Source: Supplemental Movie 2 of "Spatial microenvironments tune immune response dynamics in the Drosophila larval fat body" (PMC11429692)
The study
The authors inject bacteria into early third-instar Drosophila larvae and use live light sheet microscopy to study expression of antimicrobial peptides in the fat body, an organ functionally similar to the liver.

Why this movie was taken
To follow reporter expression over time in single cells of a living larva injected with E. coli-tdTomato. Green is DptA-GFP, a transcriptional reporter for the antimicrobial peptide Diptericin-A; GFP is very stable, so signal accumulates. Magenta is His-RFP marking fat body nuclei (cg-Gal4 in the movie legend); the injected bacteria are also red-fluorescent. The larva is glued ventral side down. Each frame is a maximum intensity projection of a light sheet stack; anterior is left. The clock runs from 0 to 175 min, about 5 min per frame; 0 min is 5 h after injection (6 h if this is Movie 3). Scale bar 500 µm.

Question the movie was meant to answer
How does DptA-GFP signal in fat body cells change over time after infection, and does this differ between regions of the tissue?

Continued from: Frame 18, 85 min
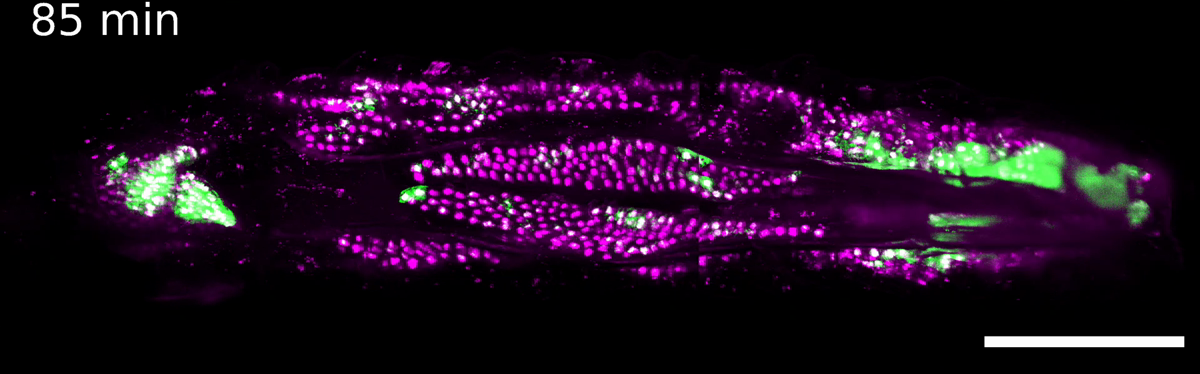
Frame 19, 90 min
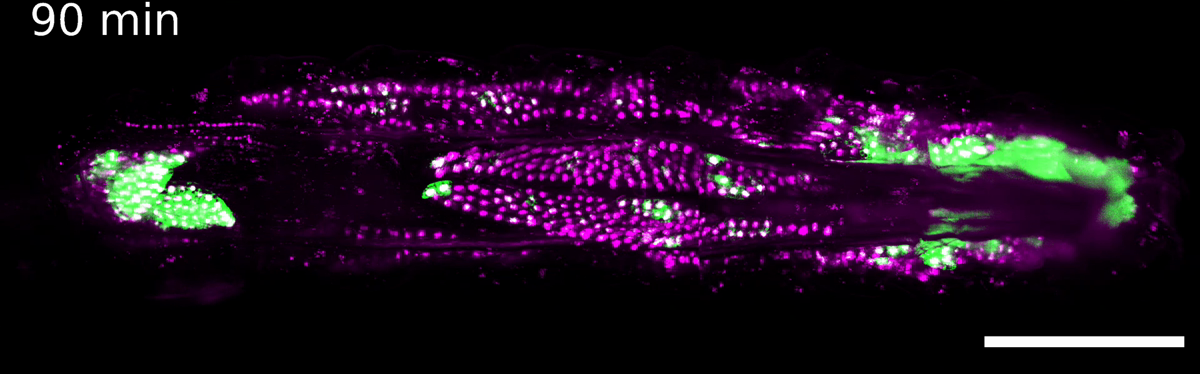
The anterior fat body shows almost uniform induction, like the rear mass at 85 min. Its two parts have swung together and spread, resolving dozens of separate His-RFP nuclei, nearly all surrounded by DptA-GFP-filled cytoplasm; mainly a few at the front and upper margins lack clear signal. The fuller GFP since 85 min only restores the level of 80 min, so the dip between was tissue position. My early "scattered cells" description no longer fits this cluster, because its cells have been filling with reporter for over an hour.

At the tail, the GFP-filled tissue again forms a continuous chain curving around the rear end, confirming that the earlier dim fragments were not shutdown. The central lobes, shifted slightly tailward, keep their tip pair and posterior groups; nearly 40% of their nuclei now carry GFP, scattered among dark neighbours. Both ends thus share strong induction while the middle remains mosaic.

Beside the anterior cluster, GFP-negative beads smaller than fat body nuclei appear in straight rows, most likely one or a few small moving objects, such as hemocytes, recorded repeatedly.

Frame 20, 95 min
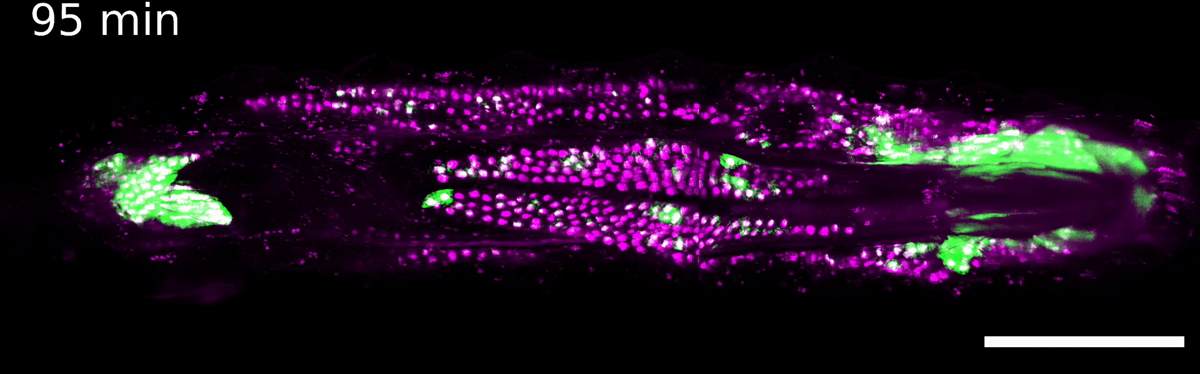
The larva extends its rear fat body toward the tail, rearranging existing Diptericin-A responders there. In the brighter posterior lateral lobe, nuclei stretch into streaks inside DptA-GFP-filled cytoplasm, and more become visible within the formerly almost featureless mass, supporting a densely induced group of fat body cells. Its slanted rear margin shifts tailward with the tissue, so the sharp edge I blamed on motion at 85 min may be a real lobe border overlying deeper, blurred fat body. The mass curving across the tail end mostly dims, probably leaving focus.

In the opposite lobe, a chain of positive cells now reaches farther tailward along the inner edge, with mostly dark nuclei outside it. This recovers the inner-edge pattern, though these cells were probably hidden before.

The central lobes open apart at the front, and their tip pair and rear groups persist. The share of central nuclei with GFP rises from about 38% to 45%; the opening helps to expose cells, but recruitment probably continues. The anterior cluster stays strongly positive, and the beaded rows beside it are gone, as expected for small objects passing through.

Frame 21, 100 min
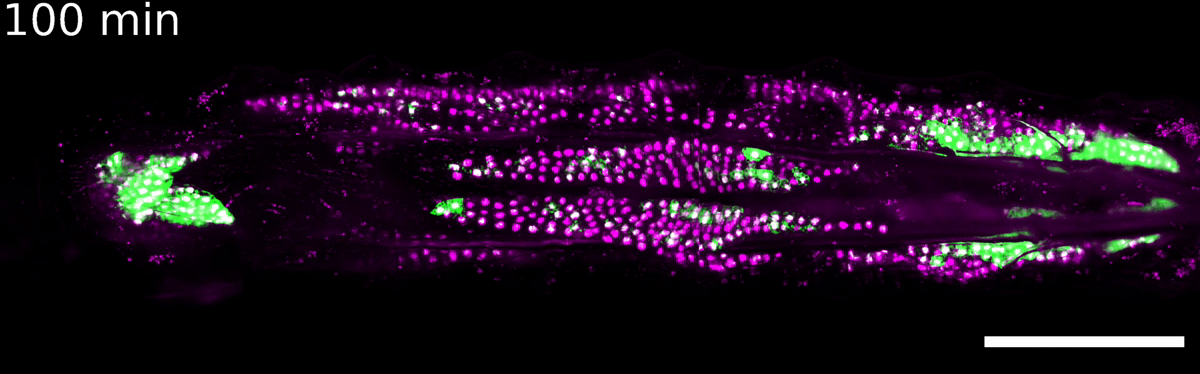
The larva relaxes and extends its rear fat body further, giving the clearest view yet of how Diptericin-A induction is distributed there. Streaked nuclei become round on both sides, and the opposite lobe's bulky DptA-GFP mass unfolds into a chain of roughly a dozen positive cells along the inner edge. In both lobes about nine in ten nuclei in the inner third are clearly positive, against about four in ten in the outer third. The inner-edge pattern therefore survives a change in tissue shape, which weakens my concern at 80 min that folding creates it. In the brighter lobe, fully GFP-filled groups are linked by cells with only a mesh of GFP between probable lipid droplets, so neighbours appear to differ in degree as well as on or off.

One midline body now has a similar dark-holed texture, favouring fat body over gut. Narrow dark arcs cross both lobes, possibly lobe borders or overlying trachea.

The central lobes keep their tip and rear responders, and nearly half of their nuclei now overlap with GFP, many of them weakly. A fuller row in one rear group may be slow accumulation or better exposure; the anterior cluster shows no clear gain.

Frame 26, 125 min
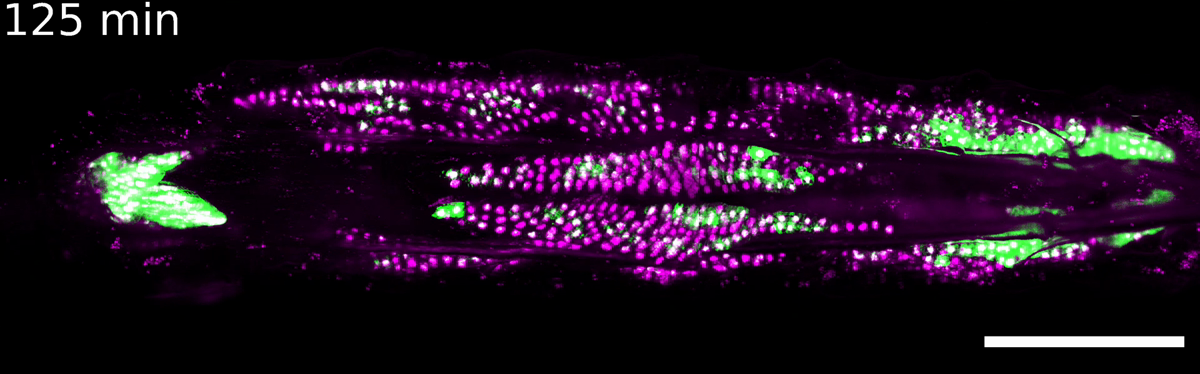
The larva lies almost still until 120 min, so for the first time the same central-lobe cells can be compared directly, and their Diptericin-A response is still building. Cells with weak DptA-GFP at 100 min nearly double their signal in 20 minutes, and the mesh between probable lipid droplets in the mid-body groups becomes fuller, as expected if these cells keep making a stable reporter. Recruitment also continues: about one in seven dark cells becomes detectably positive, mostly weakly, and no positive cell goes dark. The other dark cells stay dark beside responders, so the mosaic is not an artefact of movement, and adjacent cells probably differ in induction threshold or Imd signalling strength. New responders are hardly likelier than other dark cells to touch a positive one, which gives no support to spread between neighbours.

A patch of specks at the midline between the lobes also holds its place, which favours attached hemocytes or bacteria trapped there over freely circulating ones.

By 125 min, the larva has moved. The lateral sheet spreads and reveals more positive cells, central nuclei crowd together, and the anterior cluster smears headward; this sudden change is mainly exposure. The posterior lobes change little after rising slightly.

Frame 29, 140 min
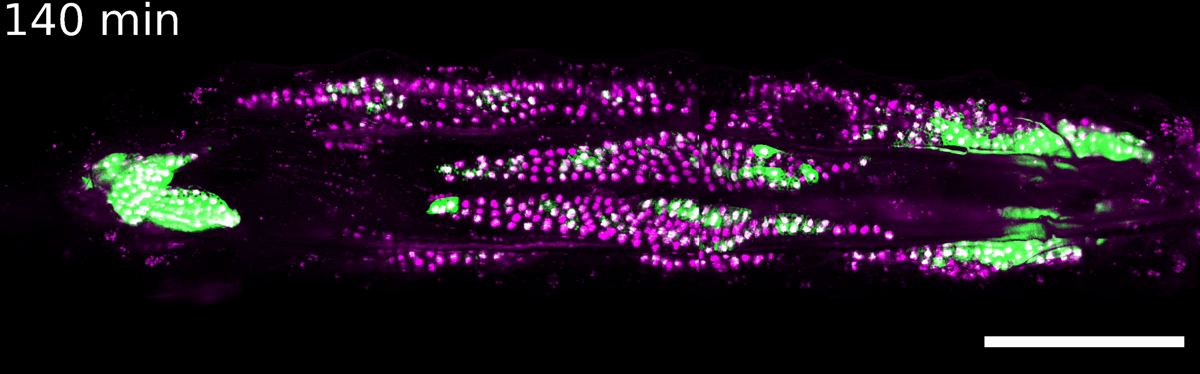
The larva pulls its rear fat body headward by 135 min and partly releases it by 140 min, so the DptA-GFP changes there reflect tissue position, not induction. In the brighter posterior lobe, the rearmost mass shortens against the group ahead, then lengthens. The narrow dark arc between them persists even when they are pressed together, favouring a real border between fat body lobes, though a trachea could lie along it. The opposite lobe's tail sliver and the rear midline body vanish and return only as fragments, while midline bodies farther forward brighten, as expected for tissue entering and leaving focus.

Grape-like clusters of specks at the tail stay nearly in place as the fat body slides past. They are probably attached elsewhere, perhaps as sessile hemocytes on the body wall.

The anterior cluster's nuclei become round again, nearly all inside GFP-filled cytoplasm. The central lobes settle with the same tip, mid-body and rear responders; their rear groups look slightly fuller, consistent with slow accumulation, while many touching neighbours remain dark.

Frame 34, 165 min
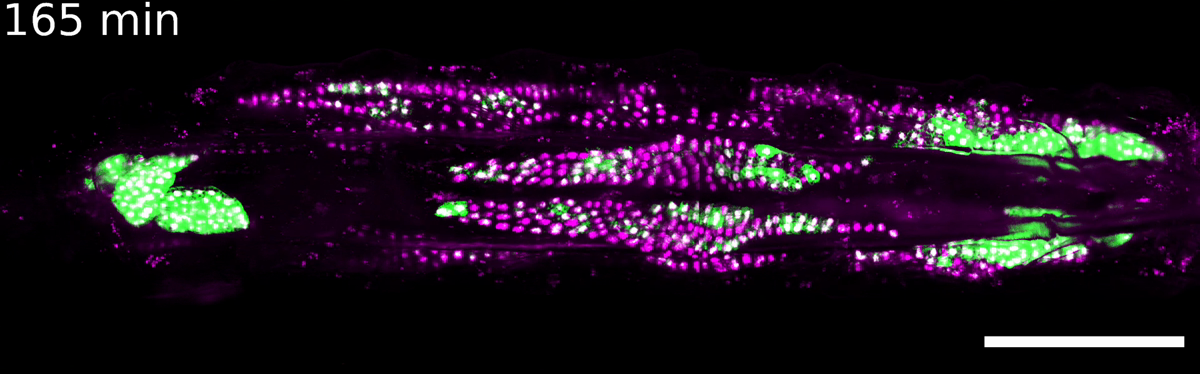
The central fat body continues to add DptA-GFP slowly, mainly in cells already expressing it, while recruitment has nearly stopped. The larva alternates between two postures, and at 160 min its central lobes return almost to their 140 min position, allowing a comparison of the same cells 20 minutes apart. Weakly positive cells gain about a fifth in both lobes, with the GFP mesh between probable lipid droplets slightly fuller, but only about two of 80 dark nuclei become positive. About 60% of central nuclei now carry GFP. Many touching neighbours remain dark, so prolonged exposure to the same hemolymph has not evened out the response, probably because these cells differ in Imd signalling or threshold.

By 165 min the lobes have shifted again, and streaked nuclei account for the remaining differences. The opposite posterior lobe's tail sliver appears and disappears with these postures, confirming that its loss was focus.

The anterior cluster separates into clearer lobes, nearly every resolved nucleus lying in GFP-filled cytoplasm. The strong ends and mosaic middle therefore persist, with no visible wave of recruitment between them.

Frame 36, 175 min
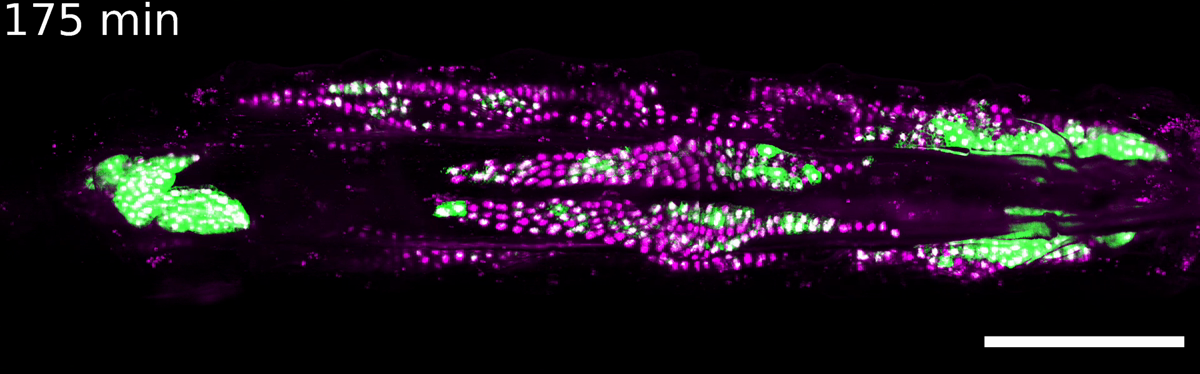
The larva lies almost still for these ten minutes, and the Diptericin-A pattern holds steady through the end of the movie. The same central tip, mid-body and rear cells keep their DptA-GFP and touching dark neighbours stay dark, so recruitment is absent or too slow to see here. Any further accumulation is within frame-to-frame variation, and in the anterior and tail masses GFP is so bright that display saturation could hide it. The response thus ends with strong ends and a mosaic middle, probably reflecting local differences in Imd signalling or threshold, although an earlier start at the ends is not excluded.

With the rear at rest, the dark arc across the brighter posterior lobe lines up with a gap between the deeper GFP bodies beside it, and a similar gap occurs on the opposite side. A structure crossing several tissue layers, probably an air-filled trachea blocking or refracting light, now seems at least as likely as the lobe border I favoured at 140 min.

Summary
Fat body cells sense Gram-negative bacteria through PGRP-LC and the Imd pathway, known from other work to drive Diptericin-A through Relish (PMC2483946). At 0 min, 5 or 6 h after injection, about a fifth of resolved anterior nuclei and an eighth of those in the brighter posterior lateral lobe had visible DptA-GFP, but only 2% in the central lobes. GFP then rose at both ends: about half of anterior nuclei were positive by 25 min, and by 60–70 min the cluster was nearly filled. The central lobes lagged. Their positive share was 5% at 35 min, 34% at 70 min, 49% at 100 min and about 60% from 130 min on, when recruitment nearly stopped.

Larval movement caused sudden changes, most clearly the enlargement of the posterior response at 45 min, which reversed at once. The sustained rise is real: it greatly exceeds changes in His-RFP, and the same central cells brighten while the larva lies still from 100 to 120 min.

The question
The movie answers this clearly in timing, less so in rate. DptA-GFP rises throughout the fat body but unevenly: the anterior cluster reaches half its final share of positive cells at about 20–25 min, the brighter posterior lobe at about 35 min and the central lobes at about 65–70 min. The lateral sheet also rises late. The centre ends mosaic. Whether the ends start earlier or express faster remains open, because crossing a detection threshold depends on both, and bright regions saturate. Stable GFP cannot show whether the promoter stays active. In the companion movie of another larva, the anterior fat body again leads and the central lobes rise from 3% to about 60% positive, but the posterior lobes are dimmer and do not clearly lead. Neither larva has an uninfected control.

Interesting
First, touching central cells differ persistently, although responders lie beside responders more often than chance (at 40 min, 33% of neighbours positive against 9% expected). New responders at 100–120 min did not clearly favour positive neighbours, which suggests local patches of readiness rather than spread. A larva shown at 24 h in the same study also has strong ends and a mosaic middle, so the pattern may last. Receptor level, Imd threshold or transcriptional bursting could explain it. I am confident of the mosaic, not its cause. Imaging Relish and a DptA MS2 reporter together, or making PGRP-LC clones, would test this.

Second, posterior responders favour the inner edge of both lobes: at 100 min about 90% of the inner third is positive against 40% of the outer third, and the bias remains at 175 min. The fly heart pumps hemolymph from posterior to anterior (PMC10130661), so flow could deliver bacteria or peptidoglycan unevenly; built-in competence could also explain it. Confidence is moderate, because folding and depth affect projections. Stopping the heart, changing the injection site and activating Imd uniformly would separate these.

Third, small specks between the head and the central lobes fall to roughly half their early number, while those at the tail stay as numerous and clusters there hold their place as fat body slides past. Sessile hemocytes, which attach to the body wall (PMC4359741), may hold bacteria there. Confidence is low: the nuclei dim only slightly, so bleaching alone is unlikely, but focus or His-RFP hemocytes could mislead. A separate hemocyte marker, phagocytosis blockade and bacterial counts would test it.

